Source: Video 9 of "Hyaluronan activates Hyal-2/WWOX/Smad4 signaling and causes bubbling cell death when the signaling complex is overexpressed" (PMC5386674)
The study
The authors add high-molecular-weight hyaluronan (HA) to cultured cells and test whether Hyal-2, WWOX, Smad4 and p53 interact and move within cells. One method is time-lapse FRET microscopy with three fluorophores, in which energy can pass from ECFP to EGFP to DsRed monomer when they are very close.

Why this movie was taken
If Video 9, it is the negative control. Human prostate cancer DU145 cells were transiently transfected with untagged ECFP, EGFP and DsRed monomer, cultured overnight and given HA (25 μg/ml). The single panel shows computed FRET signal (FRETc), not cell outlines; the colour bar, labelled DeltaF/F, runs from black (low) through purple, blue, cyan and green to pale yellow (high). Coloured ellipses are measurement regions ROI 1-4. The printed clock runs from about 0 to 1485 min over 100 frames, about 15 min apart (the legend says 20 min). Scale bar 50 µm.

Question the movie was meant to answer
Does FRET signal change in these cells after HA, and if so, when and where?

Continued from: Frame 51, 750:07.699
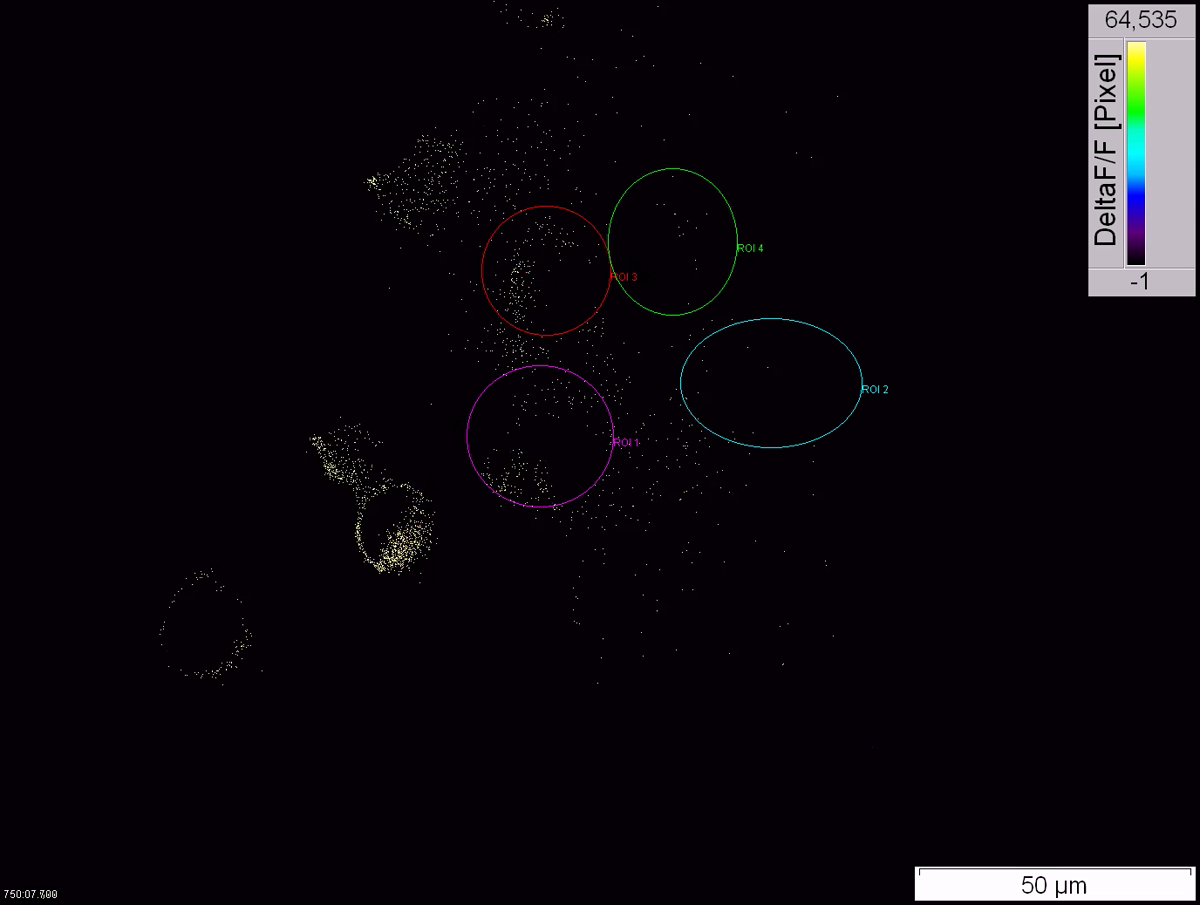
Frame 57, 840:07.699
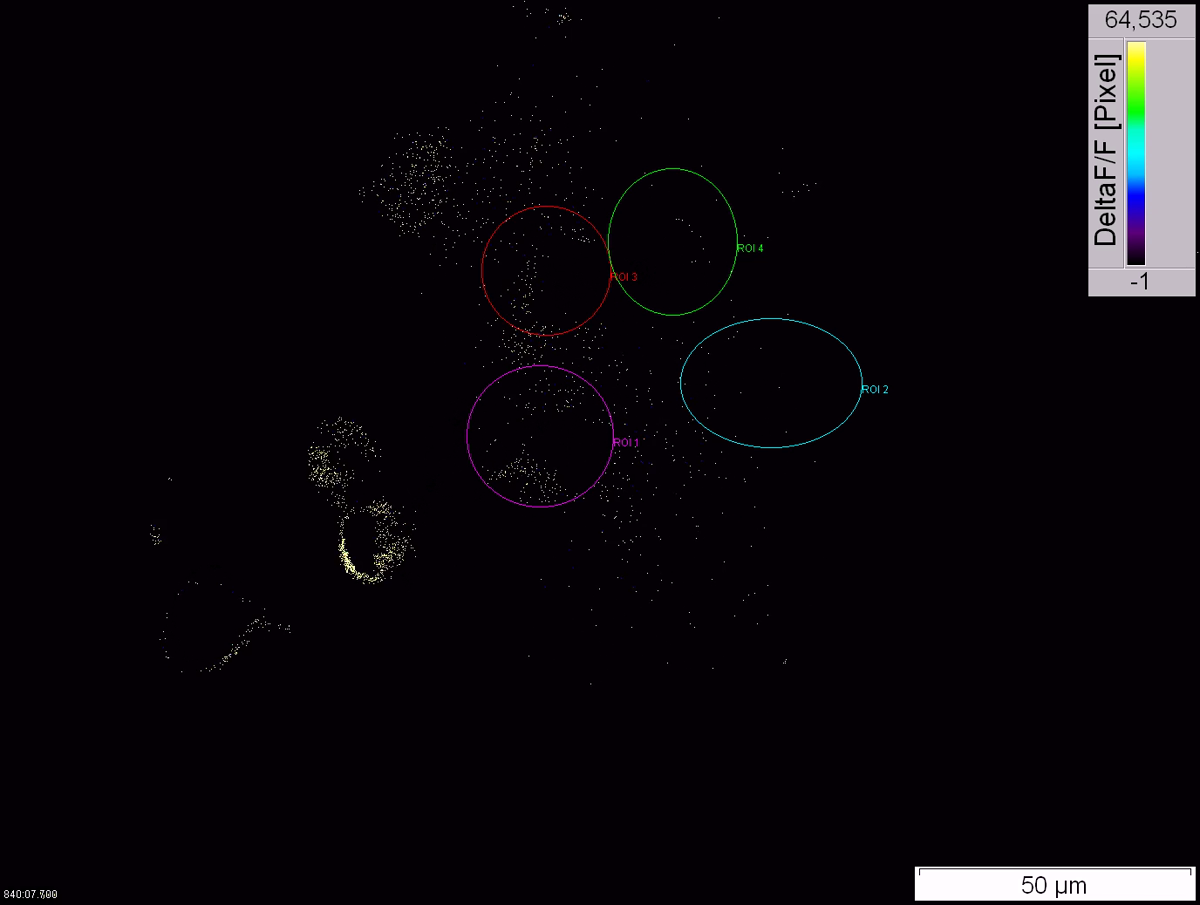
The round cell shifts its densest contents to the edge facing away from ROI 1 as it moves about 3-4 µm that way; the group still shows no shared FRETc response. That rim brightens from 765 min, while the mass toward ROI 1 stays dense until about 825 and thins by 840. This may be a leading edge, although movement into a once-dark area would also raise DeltaF/F there.

The wedge rounds up from about 795 min into an arc around its own hollow, about 12 µm across, and the bridge becomes sparse. Two adherent cells, each with a displaced compartment, now fit better than one cell and its protrusion.

The ring opens and sends a thin extension about 7 µm outward from its side facing the round cell. It is probably a living cell's edge, so my use of it as a fixed reference was too confident. Beside ROI 3, the edge focus flickers, then disperses by 840 min, fitting a ruffle that subsided.

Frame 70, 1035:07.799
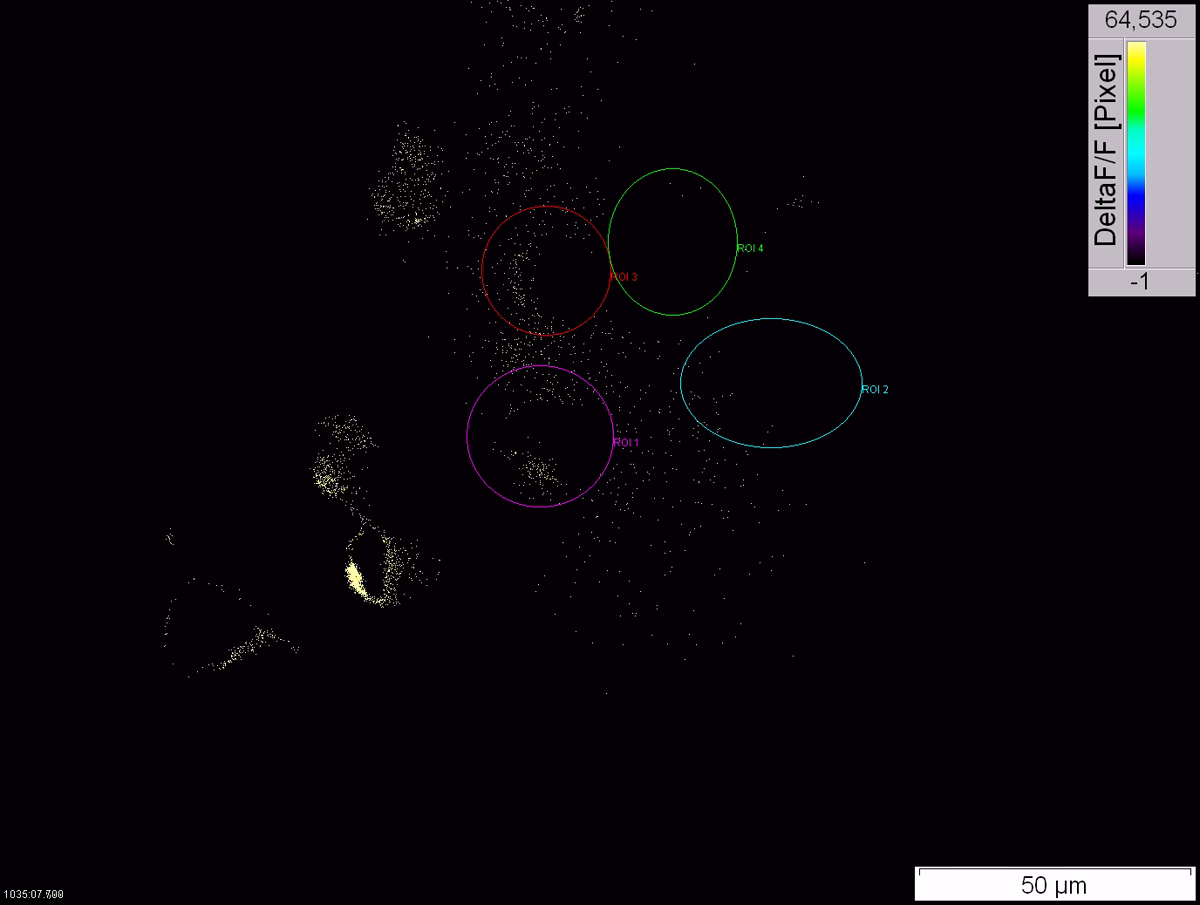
The round cell packs its strongest FRETc into a solid patch on one flank as it pulls away from its neighbour; the group still shows no shared response, and ROI 2 and ROI 4 stay sparse. The patch, about 6 µm long, fills in by 900 min and survives a general dip at 930. It travels with the cell, so fluorophore has probably crowded or aggregated there. A real complex would need evidence beyond one cell, particularly if this is the control.

The cell moves about 4 µm in the direction of its base and slightly toward ROI 1. The patch therefore sits on the flank opposite ROI 1, not at the front, so my leading-edge idea now looks wrong. The wedge-shaped neighbour barely moves, and from about 975 min the gap narrows to a thin strand. This resembles a retraction fibre or a stretched contact between separating cells, though one elongated cell remains possible.

The cell beside ROI 3 draws its scatter into a compact, tapered body, probably by retracting its edges.

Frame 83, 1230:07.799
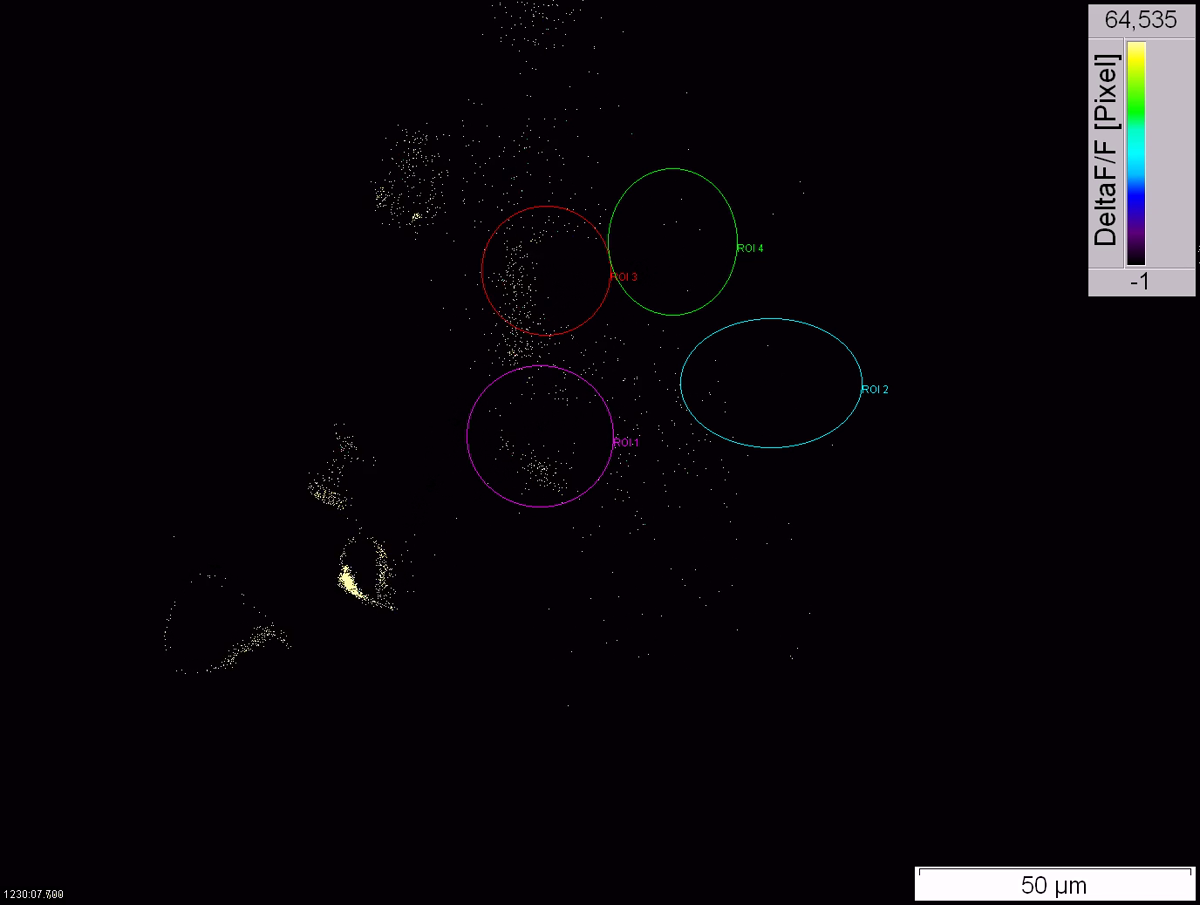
The round cell tightens its outline, while the group still shows no shared FRETc response: ROI 2 and ROI 4 stay sparse. Its base keeps advancing by about 2 µm until about 1140 min, then mostly falls back, while its apex draws in by about 3 µm. The body therefore shortens instead of migrating. Loose scatter fringing its ROI 1 side fades mainly after 1140 min, even as signal recovers elsewhere at 1200, so a thin skirt of cytoplasm was probably withdrawn. The bright patch persists and becomes a tapered crescent, with a thin tail along the base toward ROI 1. Crowded fluorophore pressed between a displaced compartment and the cell edge fits this better than a fixed aggregate.

The strand to the neighbour dwindles to a few dots. The neighbour's near end shifts about 2-3 µm toward the round cell as its far part thins; it may be contracting toward a remaining contact.

ROI 3's band becomes denser by 1200 min and largely stays so, but ROI 1 does not follow, which favours local reshaping over an HA response. A faint patch beyond ROI 4, clear only at 1170 and 1185 min, is probably a passing floating cell or debris.

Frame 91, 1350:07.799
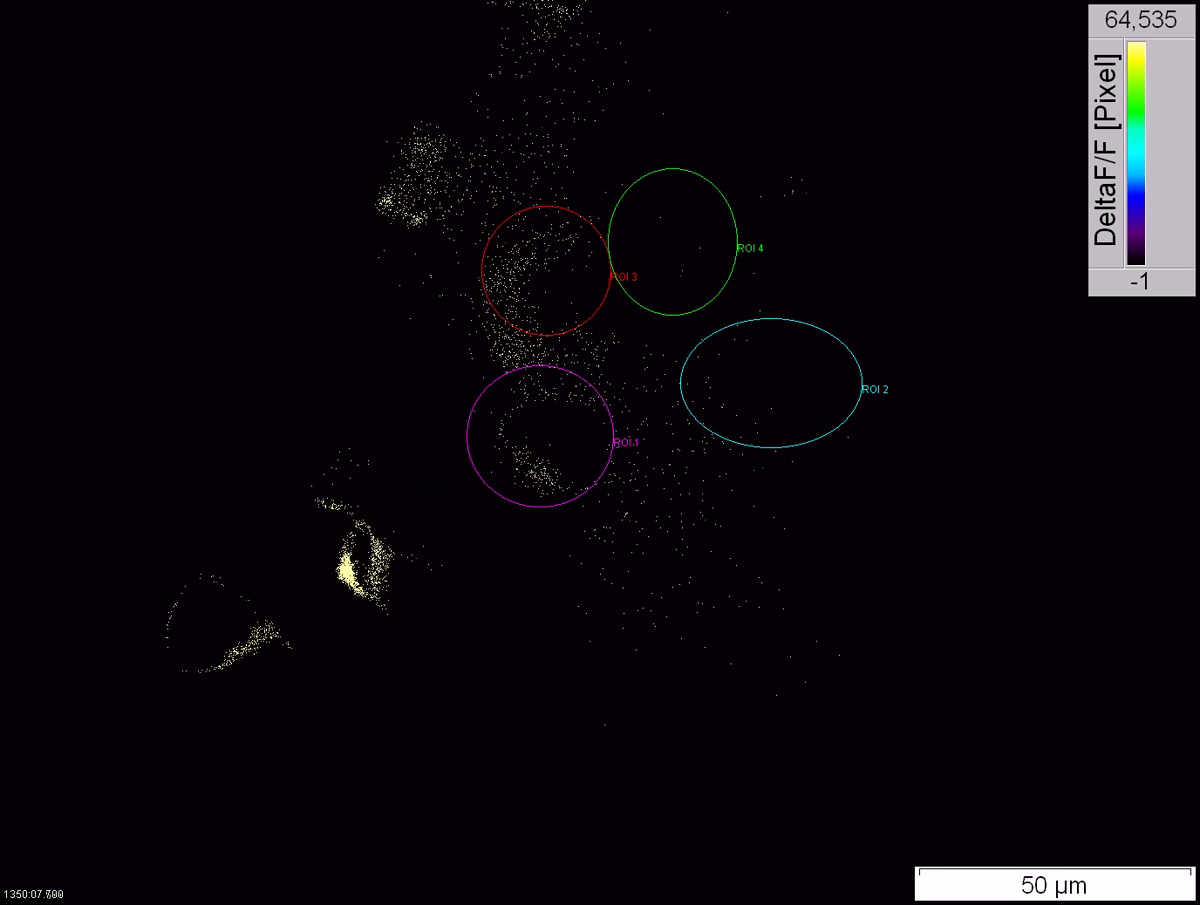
The round cell reverses course and closes in on its hollow, while the group still shows no shared FRETc response: ROI 2 and ROI 4 stay sparse. Its apex, base and bright patch shift about 2 µm toward the neighbour while the ring's outer edge barely moves. Contents spread inward from the ROI 1 side, narrowing the hollow from about 5 to 3 µm, most clearly from 1290 min. A vacuole may be shrinking, or a displaced compartment turning or being covered by cytoplasm.

The neighbour thins to a strip and its far part nearly empties, as dots from 1245 min reconnect it to the apex. This fits a protrusion draining and retracting into its cell body, so my two-cell preference is weaker, though a shrinking neighbour remains possible.

ROI 3's band broadens into a crescent, and ROI 1's arc is again clearer by 1350. Both flicker with the general signal, so an HA effect cannot be inferred.

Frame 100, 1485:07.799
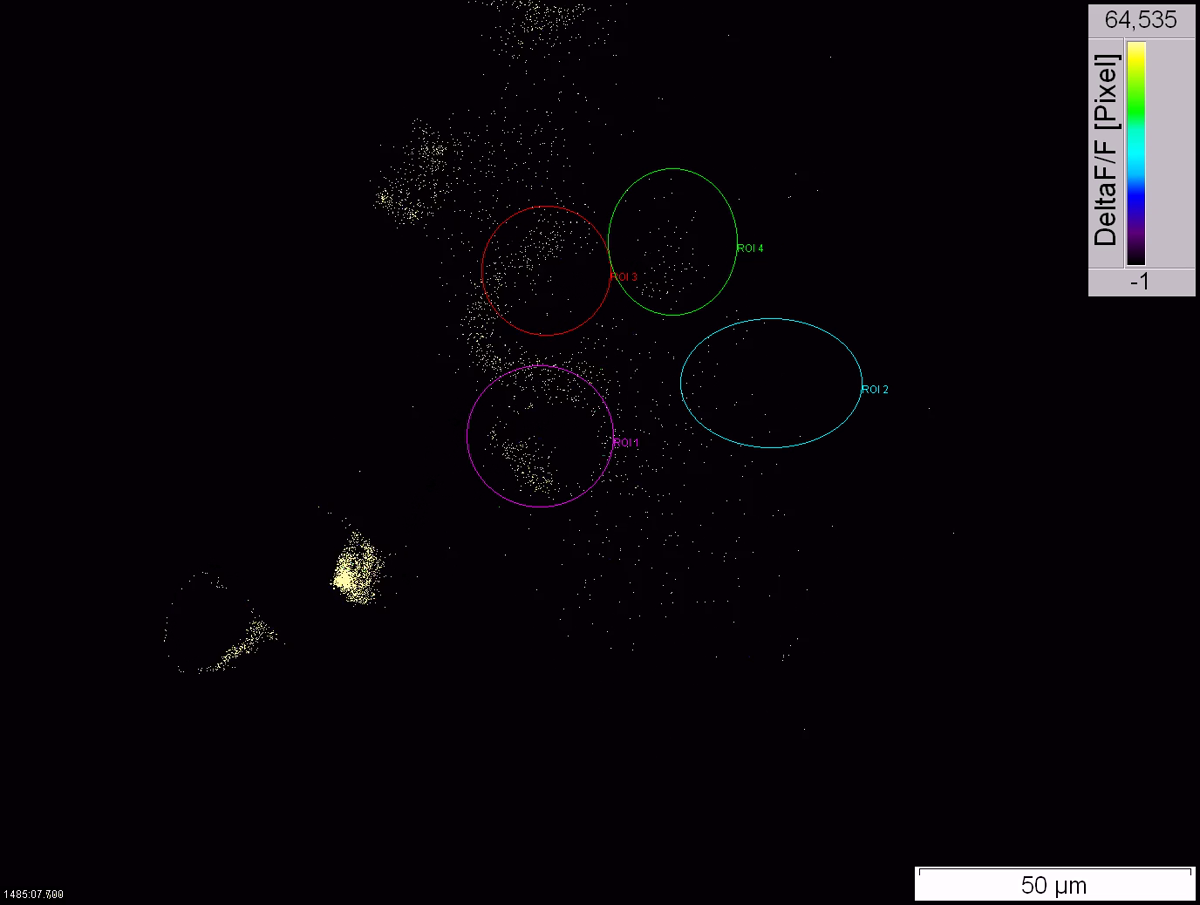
The round cell closes its hollow and contracts into a compact body, while the group ends almost 25 hours in HA without a shared FRETc response. Contents fill from the base toward the apex, leaving a small gap near the apex at 1440 min and almost none by 1485. Nuclear envelope breakdown would usually fill a nucleus within one frame, so a collapsing vacuole, or cytoplasm covering a compartment as the cell thickens, fits better. The body shortens by 2-3 µm; stress or shrinkage is possible, but no fragmentation shows. The bright patch slides about 1-2 µm back toward the base. The strip to the neighbour nearly disappears by 1485 min, further supporting a drained, retracted protrusion.

Elsewhere changes are local and late. ROI 1 gains about half again, mainly from 1425 min, and ROI 4, almost empty before, gains scattered dots from about the same time. Meanwhile ROI 3's crescent shifts mostly outside its region, so a fixed region can lose signal simply because a cell moves. A patch at the edge of the field beyond ROI 3 nearly doubles, probably a cell moving into view or spreading. ROI 2 stays sparse. The same laboratory reports no HA-induced complex of untagged ECFP, EGFP and DsRed in these cells [PMC5864757], which fits, though the movie alone cannot confirm which video this is.

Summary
The file order fits Video 9, in which DU145 cells carry free ECFP, EGFP and DsRed monomer without binding partners. Energy transfer should then reflect crowding and chance encounters, and the proposed HA–Hyal-2–WWOX–Smad4 route would be invisible unless HA changed the fluorophores or cells themselves. The authors' laboratory reports no HA-induced complex for this set [PMC5864757]. The cells began with scattered pixels, blanked at 30 min and lit again by 45 min; other movies of the study also start nearly blank. FRETc later rose and fell across the field, highest at 510 min, and the haze beyond the cells swung with it, so focus, illumination or background probably drives this. Lasting changes were local. ROI 4 peaked at 180 min and faded by 435. A focus outside the regions grew into a pear-shaped cell body by 435 min. That body opened a hollow by 525 min, rounded by 720, packed a bright patch onto one flank by 900, and became compact by 1485 as its link to the neighbouring wedge nearly vanished. ROI 1 and ROI 3 formed shifting arcs; ROI 2 stayed sparse.

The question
FRETc changes, but not as a sustained shared response to HA. ROI 4 rises from 45 min, peaks at 180 and is nearly empty from about 600 until a small gain after 1425. ROI 1 and ROI 3 peak around 450–510 min and then rearrange loose scatter; ROI 2 never fills. The strong increase is confined mainly to one body outside the regions, dense from 435 min and still holding a dense patch at 1485; an extension on the ring also becomes dense. The study's legends warn that floating dead cells give false signal, which could apply to this body and to the patch seen only at 195 min. Video 8, which the authors also label "no signaling", likewise develops dense, hollow and crescent-shaped FRETc. The movie answers only partly: there is no untreated movie, cell outline or separate fluorophore channel, and DeltaF/F may rise simply when cells enter once-dark areas.

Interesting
1. The round cell's hollow travels with it, changes shape and closes mainly between 1290 and 1485 min. In the study's merged bright-field movies, FRETc often forms crescents beside round cell bodies or clear swellings, so the hollow could be one of these, a vacuole or a displaced nucleus. I am confident it changes, but not what it is. Bright field with nuclear and endolysosomal dyes would distinguish these.

2. The bright patch persists from about 900 min, sliding along the flank of a shrinking cell. Crowded or aggregated fluorophore, or a dying cell, seems likelier than a specific complex (moderate confidence). Acceptor photobleaching, single-fluorophore controls, FRAP and a death marker would test this.

3. The ring sends an extension toward the round cell from about 780 min, about 7 µm long by 840 and denser at 1485. Meanwhile the round cell moves about 15 µm from 450 to 1485 min, and the gap between their edges falls from about 27 to 10 µm. They may be sensing each other or meeting by chance; with one pair, confidence is low. Tracking many pairs with membrane and actin markers, with and without HA or CD44 blockade, would tell.

